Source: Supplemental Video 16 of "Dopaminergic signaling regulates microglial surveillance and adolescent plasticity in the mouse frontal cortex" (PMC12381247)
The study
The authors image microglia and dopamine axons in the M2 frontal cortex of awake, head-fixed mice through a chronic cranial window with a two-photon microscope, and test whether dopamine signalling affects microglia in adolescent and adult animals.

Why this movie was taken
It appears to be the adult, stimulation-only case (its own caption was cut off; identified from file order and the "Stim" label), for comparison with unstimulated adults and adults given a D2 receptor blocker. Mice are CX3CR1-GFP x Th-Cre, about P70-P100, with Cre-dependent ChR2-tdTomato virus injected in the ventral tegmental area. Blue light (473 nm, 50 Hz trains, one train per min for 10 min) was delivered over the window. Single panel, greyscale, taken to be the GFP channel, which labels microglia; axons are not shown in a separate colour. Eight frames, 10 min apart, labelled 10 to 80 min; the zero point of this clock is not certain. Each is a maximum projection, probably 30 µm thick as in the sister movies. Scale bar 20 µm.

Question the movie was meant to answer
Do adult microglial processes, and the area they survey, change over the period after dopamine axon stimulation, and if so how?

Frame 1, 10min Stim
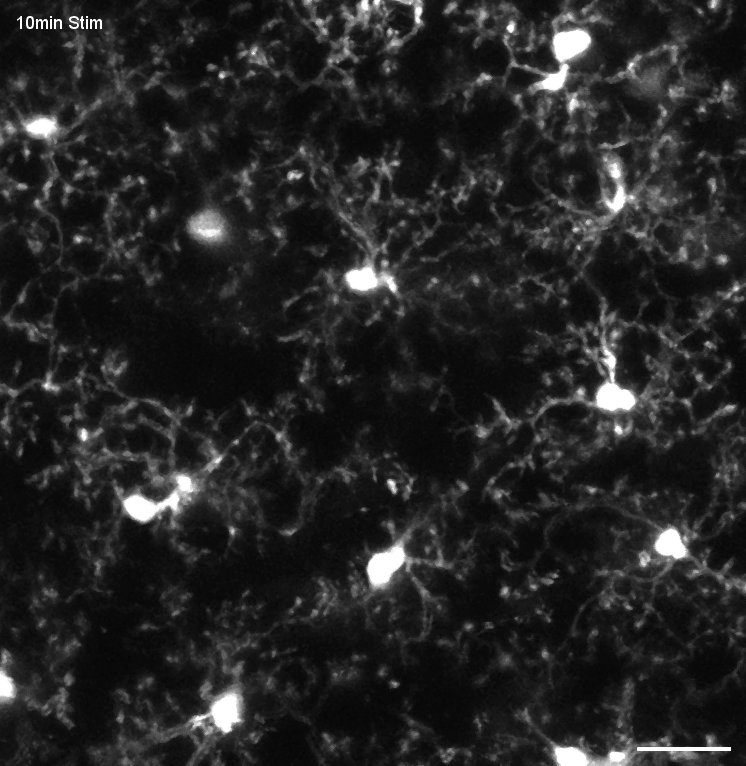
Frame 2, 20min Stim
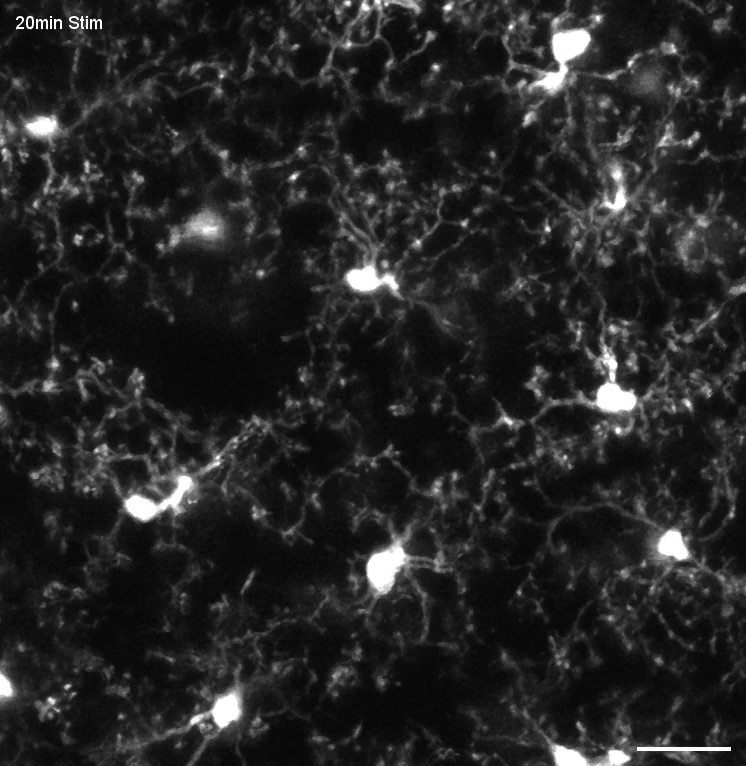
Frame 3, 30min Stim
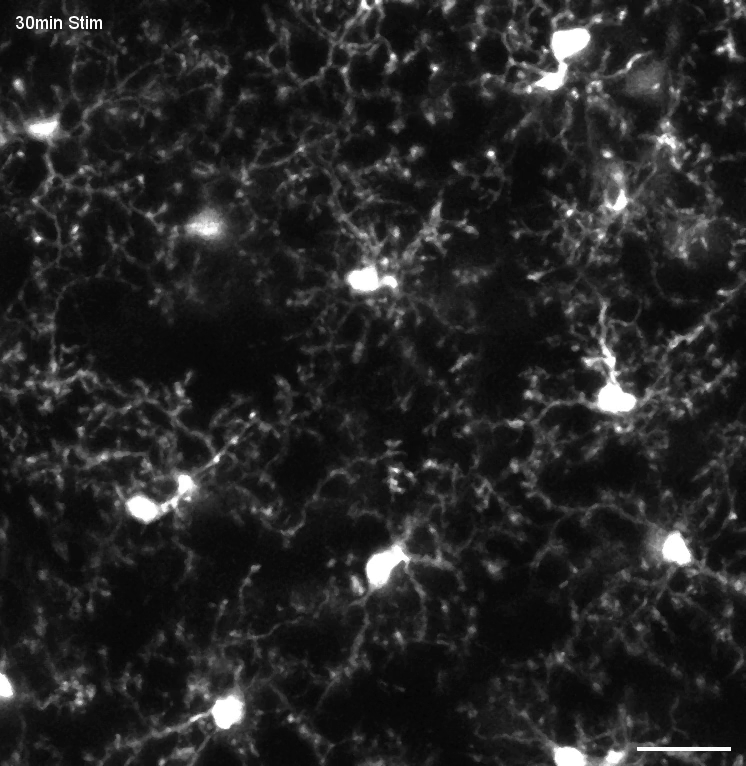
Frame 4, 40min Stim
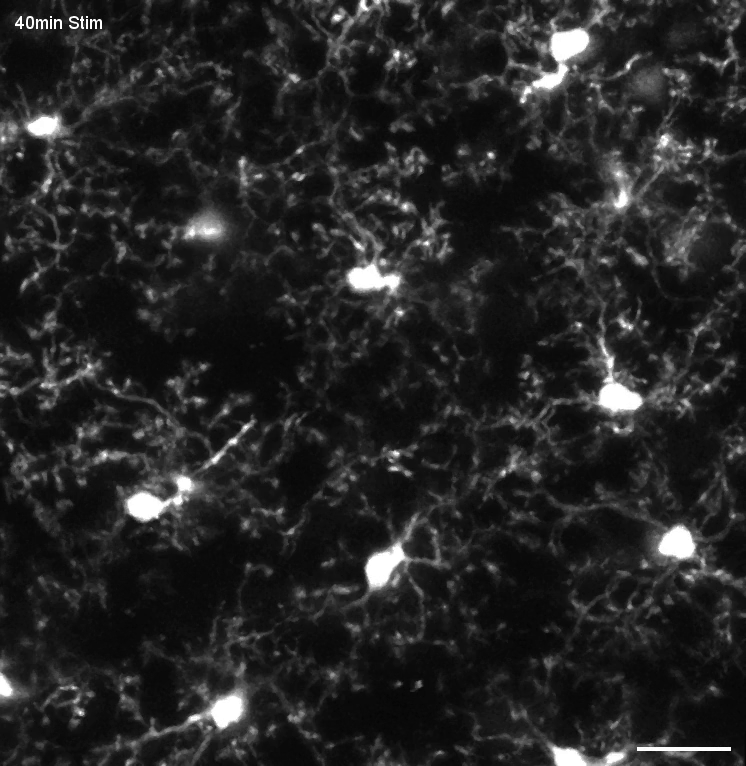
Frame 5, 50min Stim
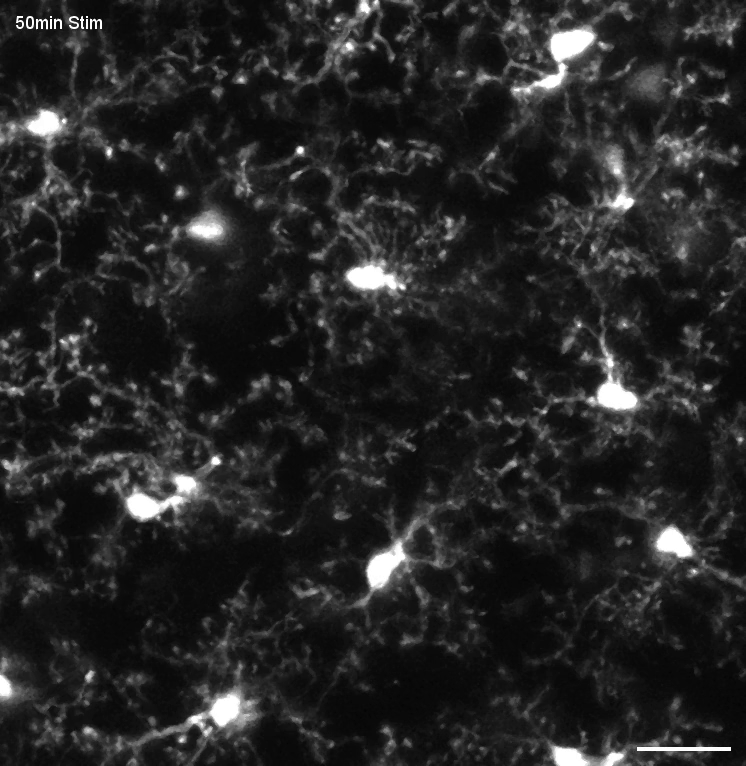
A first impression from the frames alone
A nearly empty patch of neuropil is occupied step by step and stays occupied while its twigs are replaced. The frames show the left part of the gap almost empty at 10-30 min. A forked tuft stands at its lower edge at 40 min, twigs lie deeper in it from 50-60 min, a crown fills it at 70 min, and finer twigs reach as far at 80 min. Individual twigs rarely last one interval, yet the occupied area is kept, so the cell appears to retain a territory rather than particular branches. Baseline surveillance is usually described as random and balanced, so a directional change over an hour is unusual. Inference: the cell may be taking over space left by a neighbour, responding to a slow local cue, or reacting to a delayed stimulation effect. Slow depth drift is the main alternative.

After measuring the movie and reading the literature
Empty patches fill slowly, with or without stimulation
A nearly empty patch of mouse cortex was partly filled by microglial branches over about an hour after dopamine-axon stimulation, but patches in two unstimulated movies filled and stayed filled in the same way, so this looks like ordinary branch remodelling.

The tests that count against the finding come first. The first reader named a refuter: gaps in unstimulated animals filling at the same rate. That test was run and largely came out against the finding. In the unstimulated adult, a window of the same size went from 2-7% process cover at 10-30 min to 19-21% at 60-80 min and stayed there; in the unstimulated adolescent, a slightly smaller window went from 3-11% to 18-20%. Here the matching window went from 2-10% to 19-25%. When gaps were chosen on frame 1 alone, 25 of 25 held some process by 80 min, and 19 of 25 reached 12% cover or more: 5 of 5 here, 14 of 20 elsewhere. Three tests could not be run: coverage at each depth, tracing twigs in three dimensions, and the state of this patch before stimulation.

What was seen still stands. Microglia continually rebuild their fine branches, and here a tuft grows into the largest empty disc of the field, from a trunk that appears to belong to the cell below. Cover of a 30 x 19 µm box rises from about 5% to 15-19%, and the leading edge moves about 14 µm. With wide windows this is the largest gain of the five movies. The one other disc as large, in an unstimulated adolescent, stayed nearly empty, but it looks vessel-like. So the size of the patch may be unusual, on one case.

Parts of the description are too strong. The right half remains mostly dark, cover falls at two steps, and twig survival is close to the field average: 61-73% against 68-75% of pixels over ten minutes. The trunk persists, so the cell keeps branches as well as territory.

Depth drift may contribute. One blurred soma brightens at 50-70 min and another correlates with the filling at r=0.61; but the first falls below its start at 80 min while the patch stays occupied.

The paper's caption calls this movie recovery of surveillance after stimulation, and adult volume dips and is near baseline at 90 min. Yet adult 10-90 min surveillance does not differ from unstimulated animals, and the unstimulated movies fill too, so recovery is possible but unnecessary. Takeover of a neighbour's space, or a local cue, has no direct support.

The nearest opened paper already describes stable territories with incessantly moving branches. My inference is ordinary arbor remodelling, about 65% likely, noticed because the emptiest place attracts the eye. What remains is a clear example, not a new behaviour.

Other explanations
(1) Recovery of ground lost during stimulation, about 15%. For: Video 16 caption 'recovery of surveillance post-stimulation'; Fig. 6g adult volume dips at 10 min and is near baseline at 90 min. Against: same filling in both unstimulated movies; adult 10-90 min surveillance does not differ from unstimulated, p=0.77; no t=0 frame of this field.
(2) Depth drift, about 15%. For: one blurred soma brightens at 50-70 min (112, 120, 115 against about 101) and another correlates with filling, r=0.61. Against: the first falls to 94 at 80 min while cover stays 14.9%; its correlation with filling is 0.41; the tuft advances from a visible trunk; the authors applied Correct 3-D drift. Needs z-stacks.
(3) Local cue or takeover of a neighbour's space, about 5%. No soma lost, no withdrawing neighbour and no cue seen; unstimulated gaps fill likewise.
(4) Display scaling, under 2%: cannot create branched structures; the trend is threshold-independent.
(5) Permanent vessel or soma shadow: excluded for the filled part only; the dark right half could be one.

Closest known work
PMC10746140 (opened, passages) is nearest: microglia in freely behaving mice 'maintained a relatively stable territory of surveillance' while projections extended and contracted incessantly, endpoint speed 1.39 µm/min, with occasional short-range translocation beyond their boundaries. Same: kept territory with moving twigs. Differs: region, time scale, no gap followed. Left as new: only a frame-by-frame example of a vacant patch being entered over an hour.
PMC12381247 (source; passages and figures opened): average recovery and pictured regrowth into dark patches; no gap followed step by step.
PMC9946443 (opened, passages): hippocampal fine-process turnover about 60-70%; no territory trend.
PMC10993621 (opened, passages): microglia rearrange over weeks after irradiation and keep territorial organisation; soma level, far slower.
PMC12157663 (title and abstract opening only): microglial tiling and CD72.

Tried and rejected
My earlier conclusion that no other movie showed this kind of filling: wrong. It came from asking for windows emptier than 6.5% over a large area; smaller windows and discs chosen on frame 1 found clear cases.
Whole-field cover as readout: unusable because histograms are matched.
Connected-component front tracing: stopped at the edge in frames 1-6; topmost-row reading used instead, excluding 40 and 50 min where twigs descend from above.
Emptying of an unstimulated adult area (about 16 to 5%) as a counterexample: rejected, since the area visibly hazes. The filling case in that movie is elsewhere, and shows discrete bright processes, though its background also rises slightly (10th percentile 16 to 19).
Pre-stimulation view of this field: not found; Video 13 and Fig. 6f Stim show other fields.

